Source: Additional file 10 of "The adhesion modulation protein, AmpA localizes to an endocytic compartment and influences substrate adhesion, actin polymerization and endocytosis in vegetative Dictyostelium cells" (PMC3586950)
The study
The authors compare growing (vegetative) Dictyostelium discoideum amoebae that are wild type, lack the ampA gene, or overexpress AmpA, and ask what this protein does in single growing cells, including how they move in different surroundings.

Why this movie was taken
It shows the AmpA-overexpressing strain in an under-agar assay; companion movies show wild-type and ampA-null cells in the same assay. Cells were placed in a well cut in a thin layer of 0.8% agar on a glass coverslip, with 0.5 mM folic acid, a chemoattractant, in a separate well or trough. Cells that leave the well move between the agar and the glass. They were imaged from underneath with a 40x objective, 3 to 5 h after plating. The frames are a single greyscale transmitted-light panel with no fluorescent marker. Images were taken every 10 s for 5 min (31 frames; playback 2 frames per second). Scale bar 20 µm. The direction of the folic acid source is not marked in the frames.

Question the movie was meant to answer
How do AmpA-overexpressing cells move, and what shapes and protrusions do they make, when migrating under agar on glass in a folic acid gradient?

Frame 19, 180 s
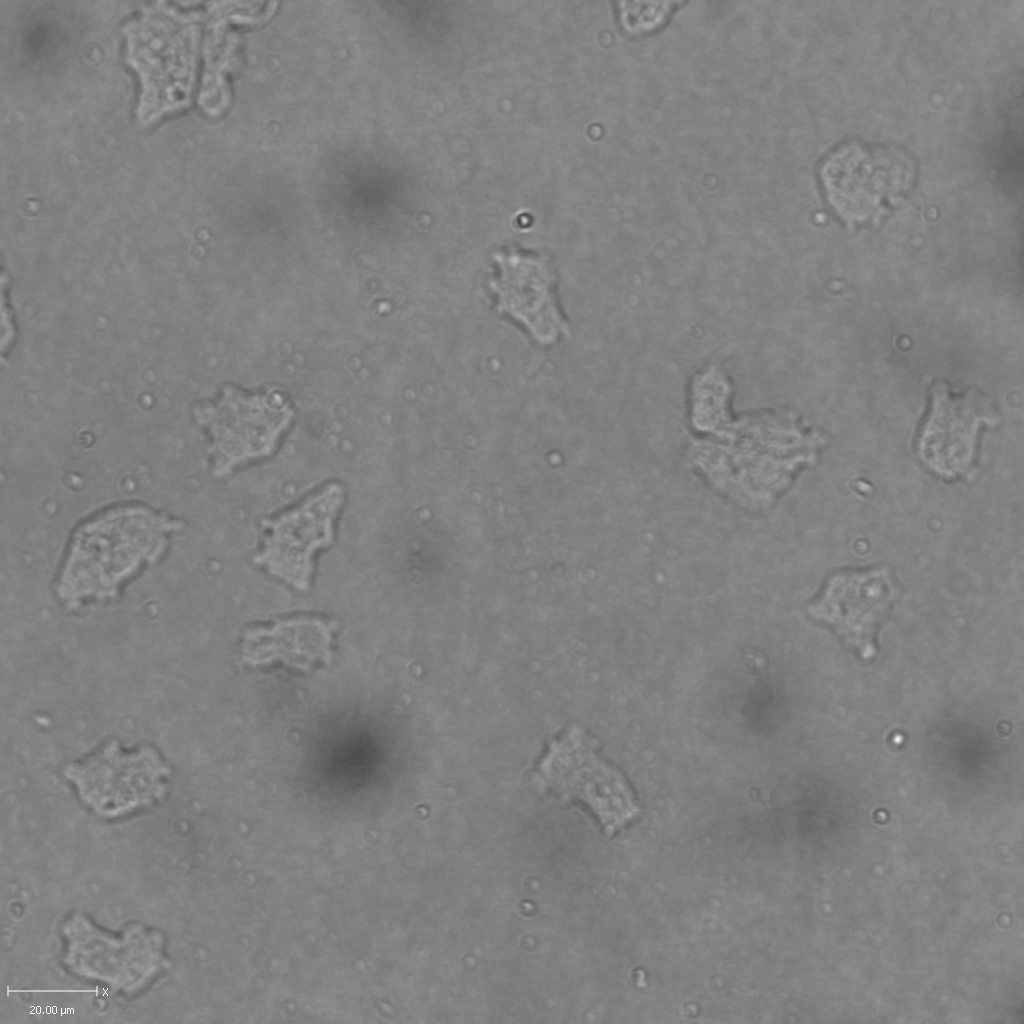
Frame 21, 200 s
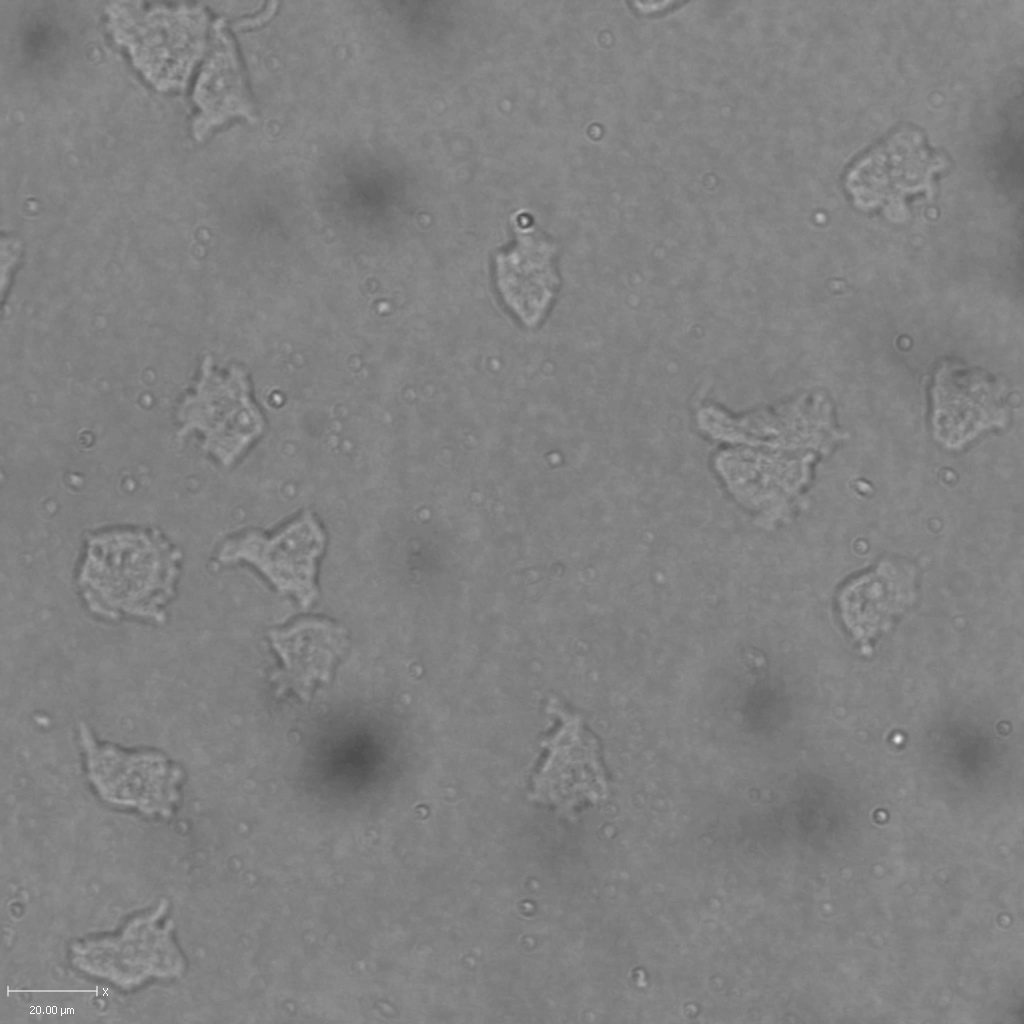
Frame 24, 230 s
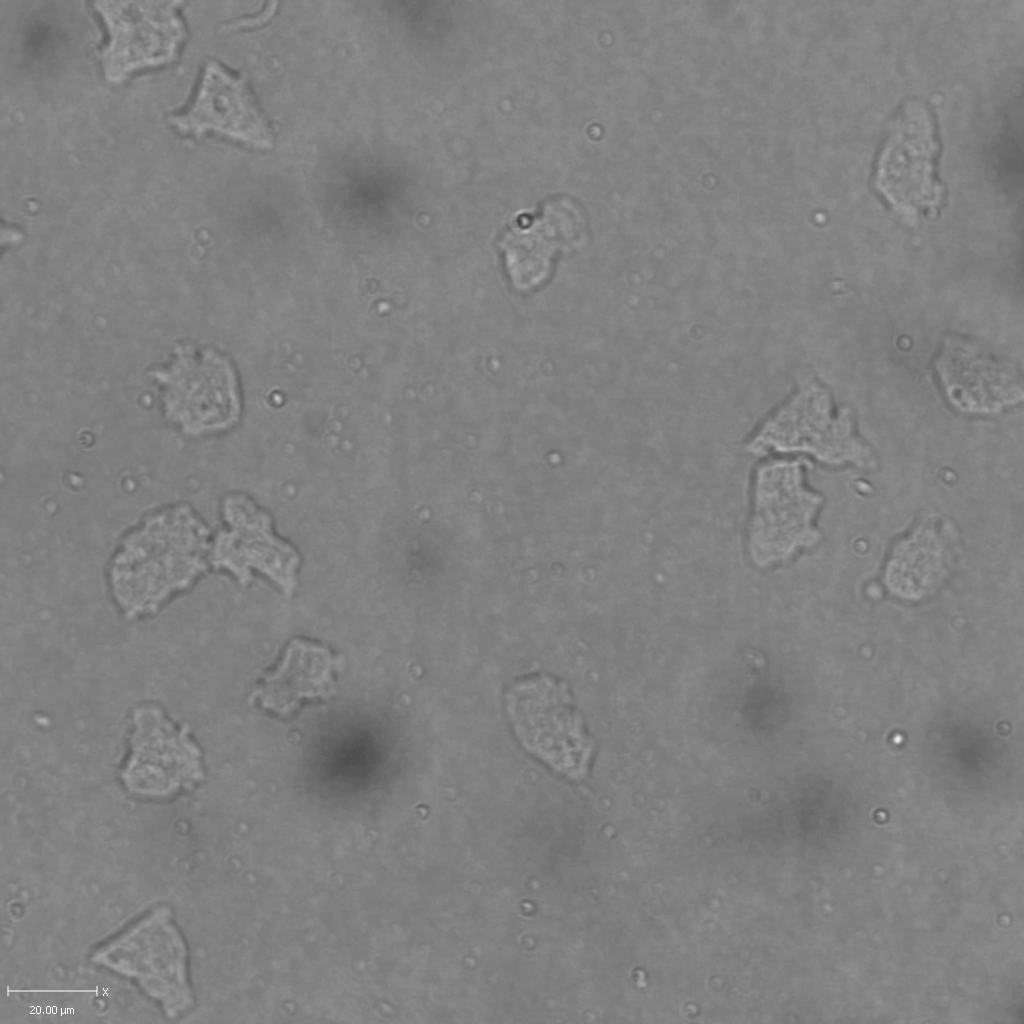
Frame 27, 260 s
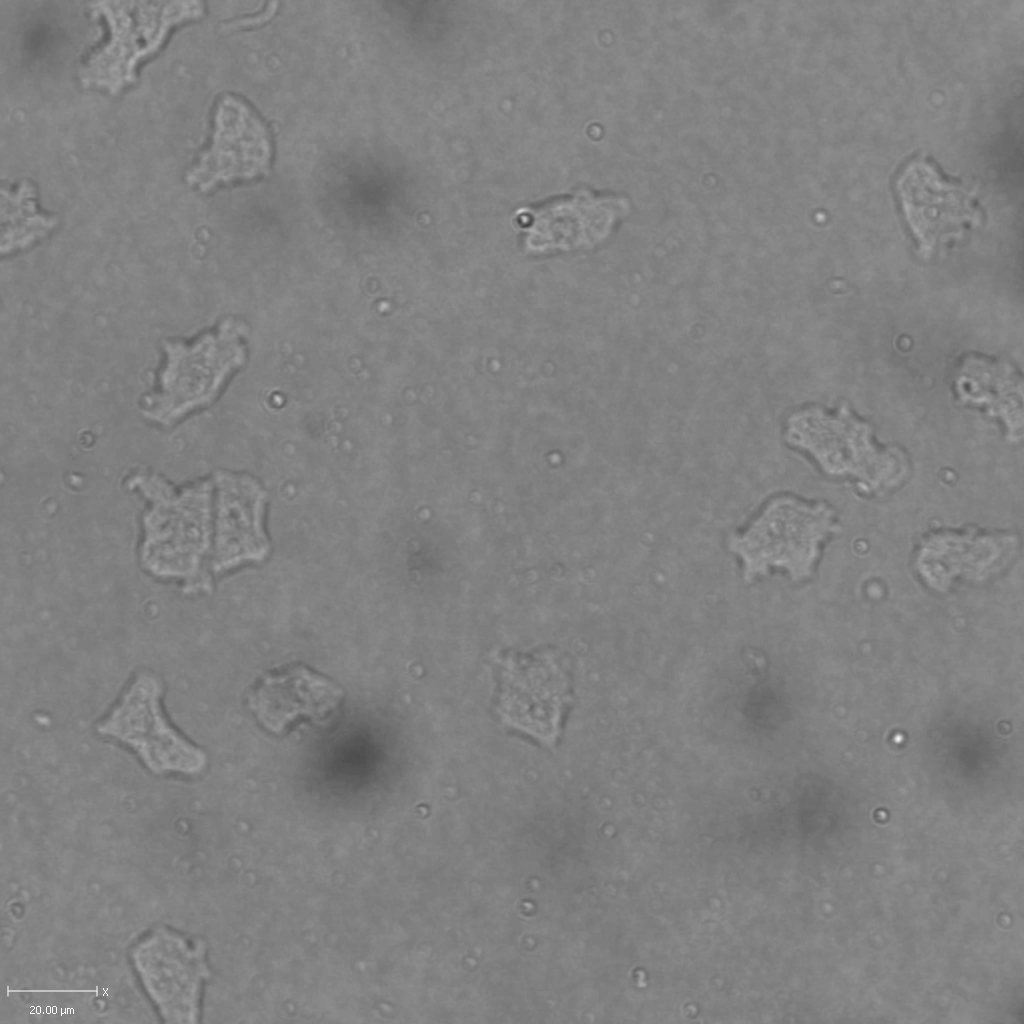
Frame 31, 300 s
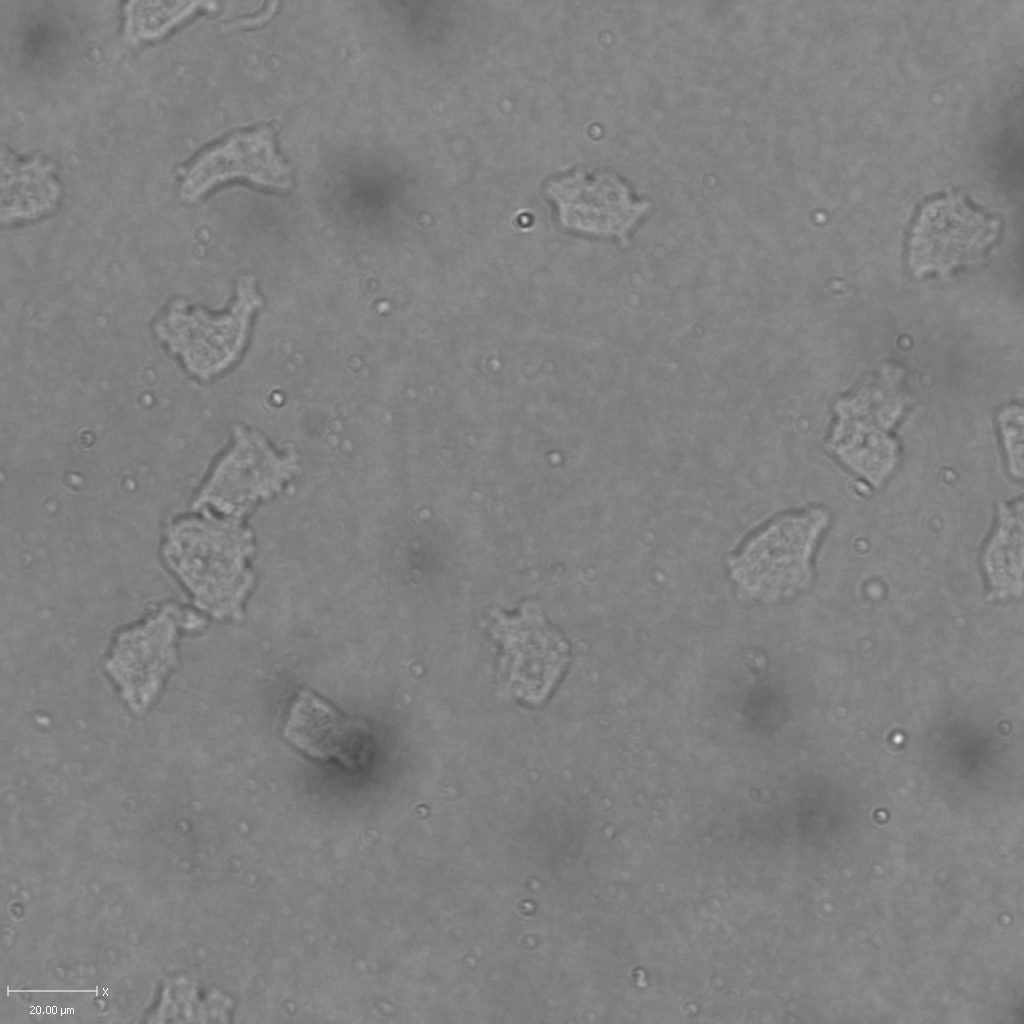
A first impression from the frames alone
The front that touches a fixed particle becomes the rear, and the cell stays attached there. The upper-middle cell reaches a ringed particle head-on at 190-200 s and nearly stalls. It builds a new front beside the particle, turns by roughly a right angle, and its trailing end is still at the particle at about 260-270 s. The upper mid-left cell has been leading with its ragged left margin. At 240 s a knob on that margin reaches a small particle; by 250 s a new front appears on the far side, and until about 280 s the old front is a tapering tail ending on the particle. Neither particle visibly moves. In both cells contact seems to turn front cortex into an adhesive rear. Possible causes are local collapse of protrusion, a failed attempt to engulf an immovable object, or a mechanical pin that lets another front win. This would be informative in a strain thought to have reduced adhesion. Two cases could still be coincidence.

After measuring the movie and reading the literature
Crawling amoebae skirt stuck particles and then leave
Two crawling amoebae did end with their tails at small stuck particles, but one slid round its particle with a turn no larger than one it had made earlier away from it, and the other was turning before it touched, so these two cases do not show that contact turns a cell's front into its rear.

Amoebae crawling between agar and glass meet small debris. The first reader proposed that a front touching a fixed particle becomes an adhesive rear. The test this needs, many contacts against matched free fronts in three strains, could not be run: there were 4 tracked head-on contacts from 3 cells, wild type had none usable, and no marker follows the cortex. What follows concerns mainly two cells.

In both, a tail does end at the particle and then lets go. In one of two, the upper-middle cell, contact is head-on. That cell halves its speed for one interval and recovers; it does not nearly stall. The ring's bearing relative to heading rises step by step from 3 to 164 degrees as the cell slides past. The turn, about 80 degrees in 80 s, does begin at contact, which speaks for an influence. But the same cell turned as much at 100-160 s, far from the ring and touching no scored particle. Published pseudopod angles cover such turns.

The mid-left case fails on timing. The knob at 240 s lies on a different, fainter particle. The named one is touched at about 260 s, beside or behind the cell, after the heading had been turning since 230 s. Its tail then ends there until 280 s.

Random virtual points gave a control. Points entered at the front left at the rear in 84% of cases, so that outcome is mostly geometry. None of 4 real contacts gave a 60-degree turn within 30 s (virtual 11%). Several numbers point the other way: 3 of 4 did by 60 s (virtual 27%), only 1 of 11 contacts in the main movie went straight through (virtual 26%), and the ring contact was unusually long and shallow (0.3-1.5% of virtual episodes). A second fixed particle also stayed near a cell's edge. These were noticed after looking.

In the ampA-null movie, cells backed away at 3 of 3 large particles examined, so the pattern is not peculiar to overexpression; half of virtual contacts there also back out.

The source-paper passages and Figures 4 and 5 do not mention particle encounters. Contact area under agar is like wild type (61% versus 58%), weakening the link to reduced adhesion. Release after failed uptake is known.

My conclusion: most likely ordinary turning past debris with a lightly stuck tail. An obstacle effect within a minute remains possible; conversion of front into rear is not supported.

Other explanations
(a) Fixed obstacle or pin that biases the turn beyond chance (about 20%). For: ring turn timed to contact, edge-hugging at ring and (863,486), 3/4 turned by 60 s, knockout 3 of 3 sites. Against: 0/4 early turns, back-out rates near virtual (5/11 vs 47%; 4/7 vs 52%), sites chosen after looking. (b) Failed engulfment and release (about 10%). For: notch at ring; known for budded yeast (PMC3022777); another particle was overlain by a cell, moved about 3 µm and left. Against: no cup resolved; untested without labels. (c) Contact converts front cortex into adhesive rear (about 5%). For: tapered tails in 2 of 2. Against: ring slides past gradually, a new lobe grows right beside it at 210-230 s, small-particle turn precedes contact; cortex identity was not followed. (d) Mask or halo artefact: may inflate dwell and depth figures, cannot explain the raw images.

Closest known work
Nearest opened: PMC3022777 (passages): Dictyostelium stalls on budded yeast, then retracts the cup and releases it, with myosin-II there. Same: particle contact then local retraction. Differs: labelled cells, yeast; passages read do not concern turning at fixed debris. PMC2668753 (passages): split pseudopods at about 55 deg, de novo in nearly random directions (mean about 100 deg) without cues; turns here are of similar size. PMC3212573 (passages): adhesion lets cells bypass obstacles, using an agar block. PMC3305346 (abstract in search only, checks, not opened): curvature waves from leading edge to back. Left as new: only a small, unproven hint of delayed turning and edge-hugging at fixed particles under agar.

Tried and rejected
A check gave no output; rerun as a check. Whole-cell tracks gave only 4 head-on events in the main movie and 1 in the knockout (turn 26 deg at 30 s, 53 at 60 s) because touching cells break tracks; the point-based test gave 11 and 7 but includes mask touches of 1-2 frames and has low power. Wild type dropped for lack of fixed particles. Drift and particle motion ruled out for the named particles. A third particle met front-on by what appears to be the same mid-left cell was overlain and moved about 3 µm without immediate reversal. Withdrawn on rechecking: the f5-7 turn of the ring cell as a free-turn control, since it was touching another particle.

